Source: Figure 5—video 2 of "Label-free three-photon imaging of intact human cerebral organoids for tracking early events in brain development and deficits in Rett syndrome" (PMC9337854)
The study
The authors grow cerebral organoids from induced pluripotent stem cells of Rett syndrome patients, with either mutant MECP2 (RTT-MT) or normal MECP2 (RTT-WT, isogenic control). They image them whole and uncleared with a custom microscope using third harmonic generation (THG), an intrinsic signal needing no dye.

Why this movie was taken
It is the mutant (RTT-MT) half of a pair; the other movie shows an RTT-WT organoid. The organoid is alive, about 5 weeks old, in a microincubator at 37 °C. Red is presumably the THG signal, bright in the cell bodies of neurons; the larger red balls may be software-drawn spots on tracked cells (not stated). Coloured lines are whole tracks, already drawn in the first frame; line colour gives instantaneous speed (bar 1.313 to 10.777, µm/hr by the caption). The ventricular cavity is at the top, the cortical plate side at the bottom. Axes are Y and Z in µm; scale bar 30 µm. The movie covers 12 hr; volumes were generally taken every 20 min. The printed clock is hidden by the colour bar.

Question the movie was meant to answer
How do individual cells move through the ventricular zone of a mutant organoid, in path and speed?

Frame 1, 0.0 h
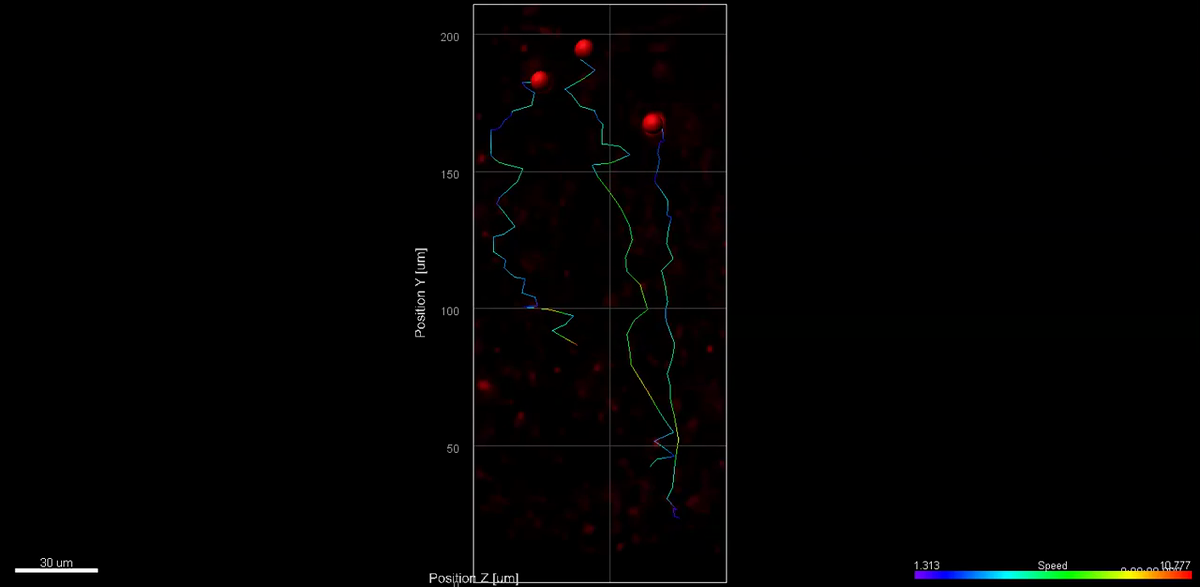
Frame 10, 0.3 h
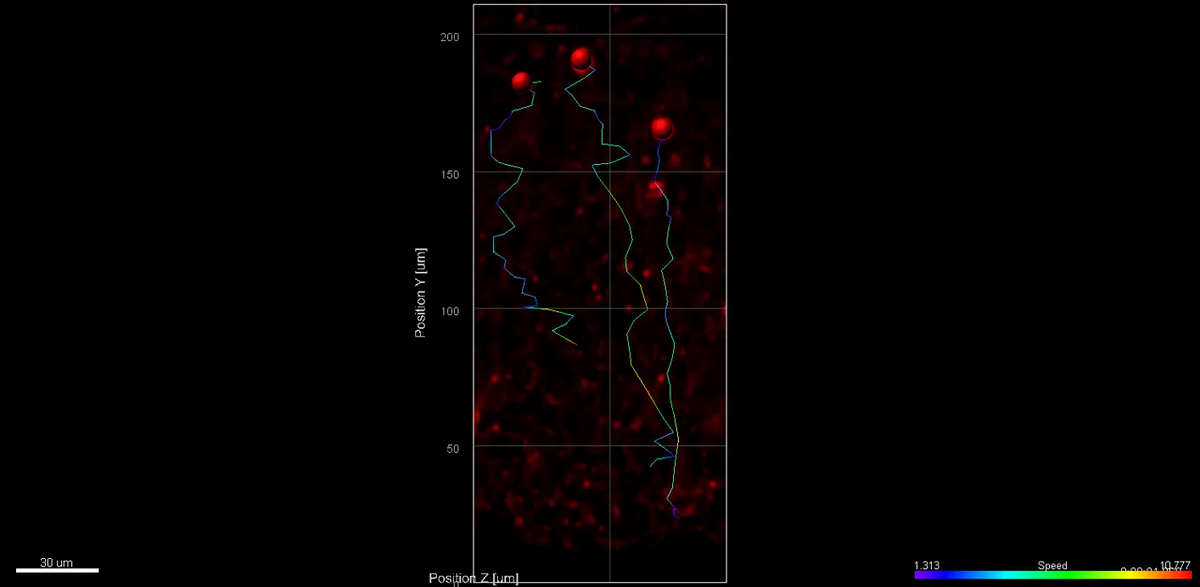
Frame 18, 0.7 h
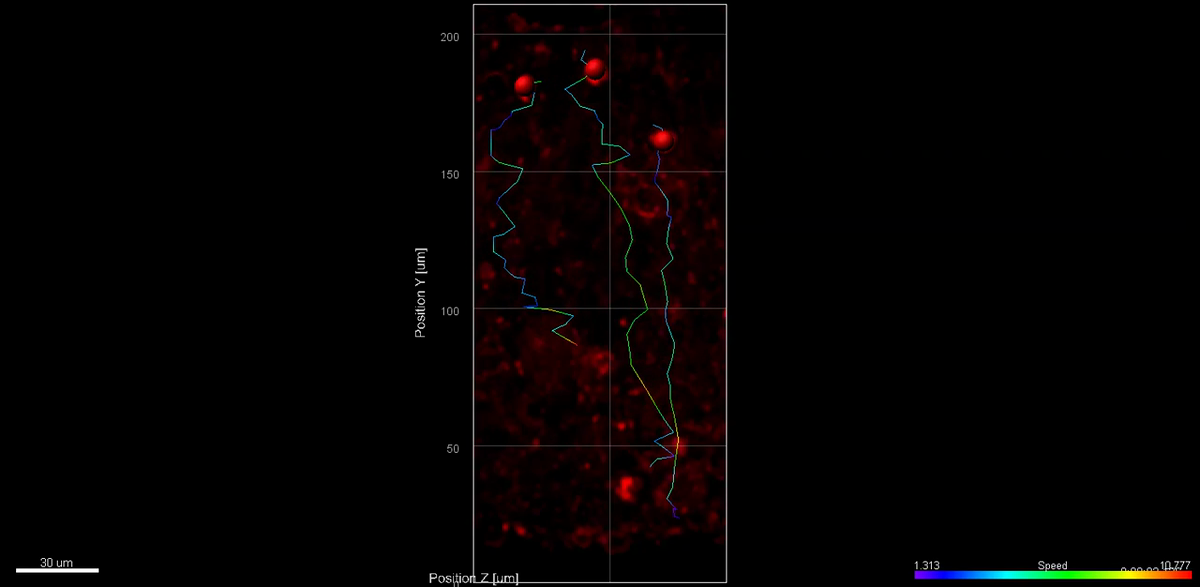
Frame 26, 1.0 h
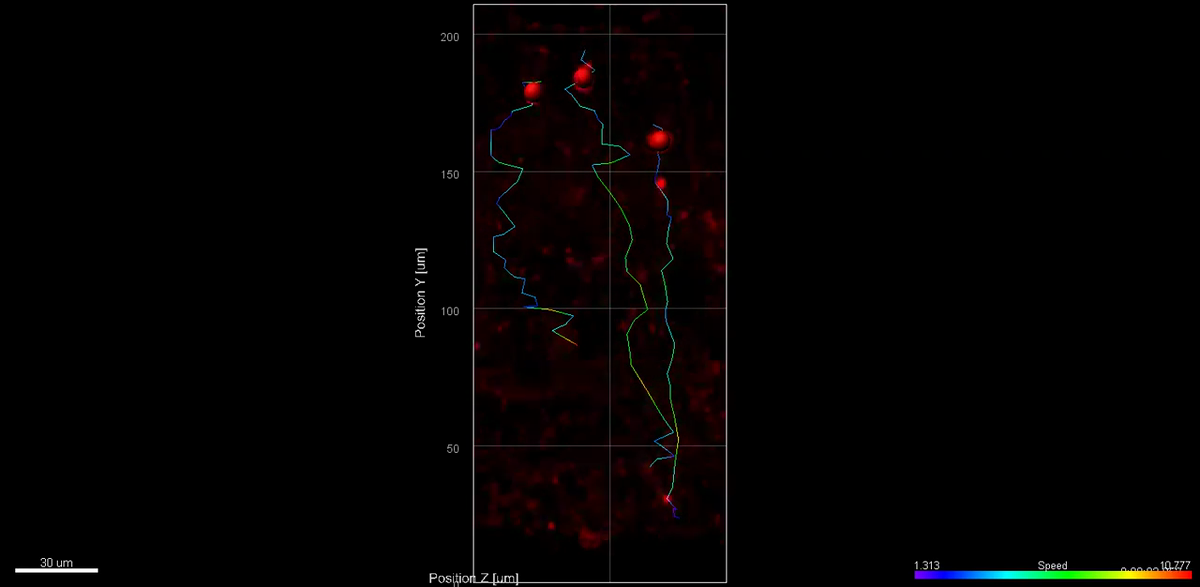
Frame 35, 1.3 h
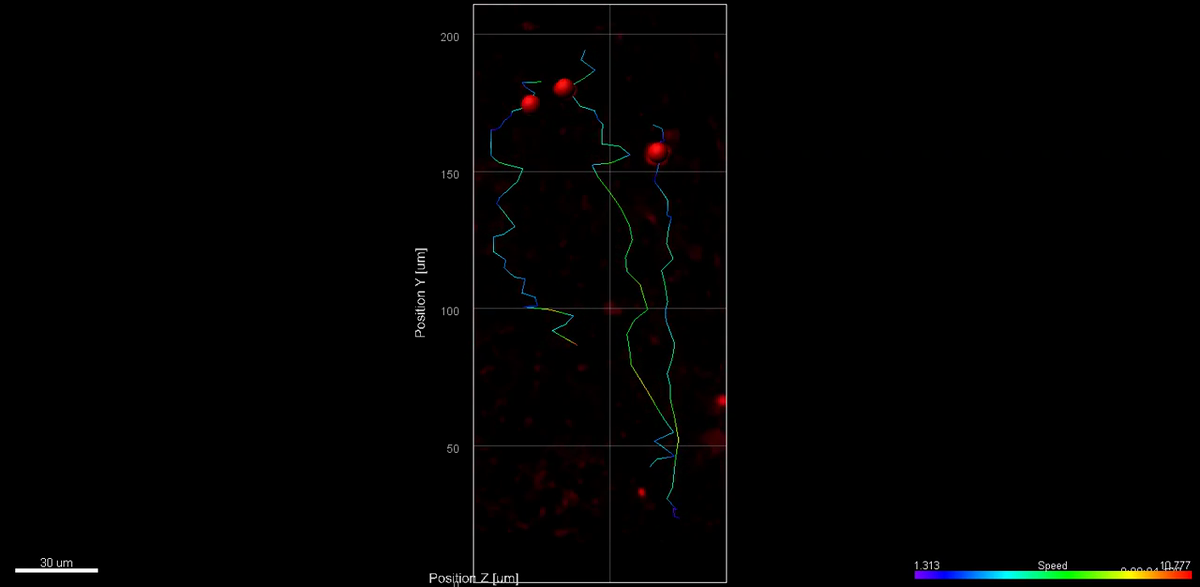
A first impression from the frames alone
The seven-volume background cycle ends in a short repeat, as if filling a fixed movie length. Seen: the surrounding arrangement recurs every seventh imaging step. Near the end the order appears to break: the 1.6 h arrangement returns at 10.6 h, the 1.9 h one at 11.0 h, the 1.6 h one again at 11.3 h, and probably the 1.9 h one at 12.0 h. Inference: five blocks of seven plus two repeated volumes give 37 time points, exactly the number in 12 hr at 20 min intervals. This suggests a short set of volumes tiled to the track length, although a cyclic acquisition or export fault is possible. If so, the background carries only about 2 h of independent tissue information.

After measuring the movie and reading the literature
Background tissue in organoid movie repeats every seven steps
In this one 12-hour movie of a Rett-mutant brain organoid, 34 of the first 35 time points share their background with others seven steps (about 2.3 hours) apart while the tracked cells keep moving, so the background looks like re-used images rather than continuous tissue.

The decisive test, comparing the raw volumes and timestamps on Dryad, could not be run here. What follows comes from one compressed mutant movie and its WT partner.

In a living ventricular wall imaged every 20 minutes, neighbouring time points should be most alike and likeness should fade. WT behaves so: the best match is a neighbour in 32 of 36 volumes. The mutant movie does not. In 34 of its first 35 volumes the best match lies a multiple of seven steps away; same-phase pairs score at least 0.47 and all others at most 0.42. Likeness is the same after 2.3 and 9.3 h (0.69 and 0.68) and repeats align to a median 0.08 pixel. Live tissue is very unlikely to do this; re-used image data would. Volume 8 is the exception, and the repeats are not identical: gain and compression alone would leave at least 0.89.

The first reader's count holds in part. There are 37 volumes. Volumes 33 and 34, taken as the break, are in normal order. The break is volume 35, back at phase 5 (0.61 against at most 0.23). Volume 36 leans to phase 6 by correlation only (0.35 against at most 0.24); the blob tests do not single it out. Filling to track length is plausible, not shown.

Do the tracked cells repeat too? If whole volumes were copied, cells should reappear where they stood in the original cycle. Testing each of the five cycles as the original, former cell sites are ordinary (median ranks 0.32-0.54; 4 of 110 above 0.9), whereas half of 272 background blobs exceed 0.9. Speaking against this are those four sites and a small body beside the right cell's start in later repeats. In WT the last volume carries the background of volume 1 (0.79); two of the three tracked cells are gone from their old sites and one leaves a faint trace. Separate layers for cells and background would explain this, but that is inference: some balls are drawn spheres, and I did not measure the signal beneath them. Cause and intent are untested.

The passages, figures and supplements opened do not mention it. Figure 5A prints every sixth volume, which hides a seven-step repeat. The nearest paper opened, a survey of image duplication, covers still figures.

The consequence is narrow: the background of this movie carries about eight independent volumes, not 37, so tissue dynamics around the cells should not be read from it. Whether the tracks or the paper's pooled speeds are affected was not tested.

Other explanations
(1) Codec artefact, about 1%. Repeats lie about 58 frames apart and the WT file of the same format shows no cycle.

(2) Seven real fields or depths visited in rotation, about 5%. Explains unlike neighbours. Against: the three tracked cells advance through all phases, methods describe one volume per 20 min, alignment holds to a median 0.03 um over 9.3 h, and volume 35 breaks the order. For it: repeats are not identical, as real revisits would not be.

(3) Cyclic file ordering or export fault repeating whole volumes with the tracked cells, about 10%. Against: former cell sites are not bright in any cycle. It survives if background and cells were separate channels, or if the bright balls are mostly drawn.

(4) The balls are only Imaris spots, so their motion says nothing about the image. Not fully excluded in this movie: glossy spheres are drawn, with a second disc beneath. Against: grey Figure 5A panels show the bodies without spheres. That each movie sphere overlies real THG signal was not measured.

(5) A 2.3-h oscillation of the whole wall, about 1%. It would not give abrupt unlike neighbours and sub-pixel return of dozens of bodies.

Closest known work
PMC4941872 (passages opened): nearest known paper opened, a survey of duplicated images in 20,621 papers, including a category where shared regions go with changed parts. Same: re-use of image data inside one paper. Differs: still figures, no movies or cyclic background in the passages read, and no mention seen of this paper. It notes that duplication can be honest error. Left as new: only the specific case, a seven-step background cycle in this movie and one repeat in its WT partner.

PMC9337854 (source, passages opened): does not report it.

PMC7849301 (not opened) and PMC10948410 (not opened): general leads only. No correction or comment was found in two searches; sources outside PubMed Central were not searched.

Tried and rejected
Codec repetition. Gain and compression as the only difference between repeats. Whole-volume copies with the tracked cells, first pooled and then cycle by cycle. Other periods from 2 to 12. A first cut using last frames of holds gave false pairs 8/9 and 13/14; redone with correlation-drop boundaries. The first offset measurement failed on a software argument; redone. The WT test in a check looked only at frame-312 sites in volume 1; the needed direction was run in a check and gave 2 of 3 clear losses, so my earlier 'without the three cells' was too strong. Top-15 blobs could not place volumes 8 and 36.

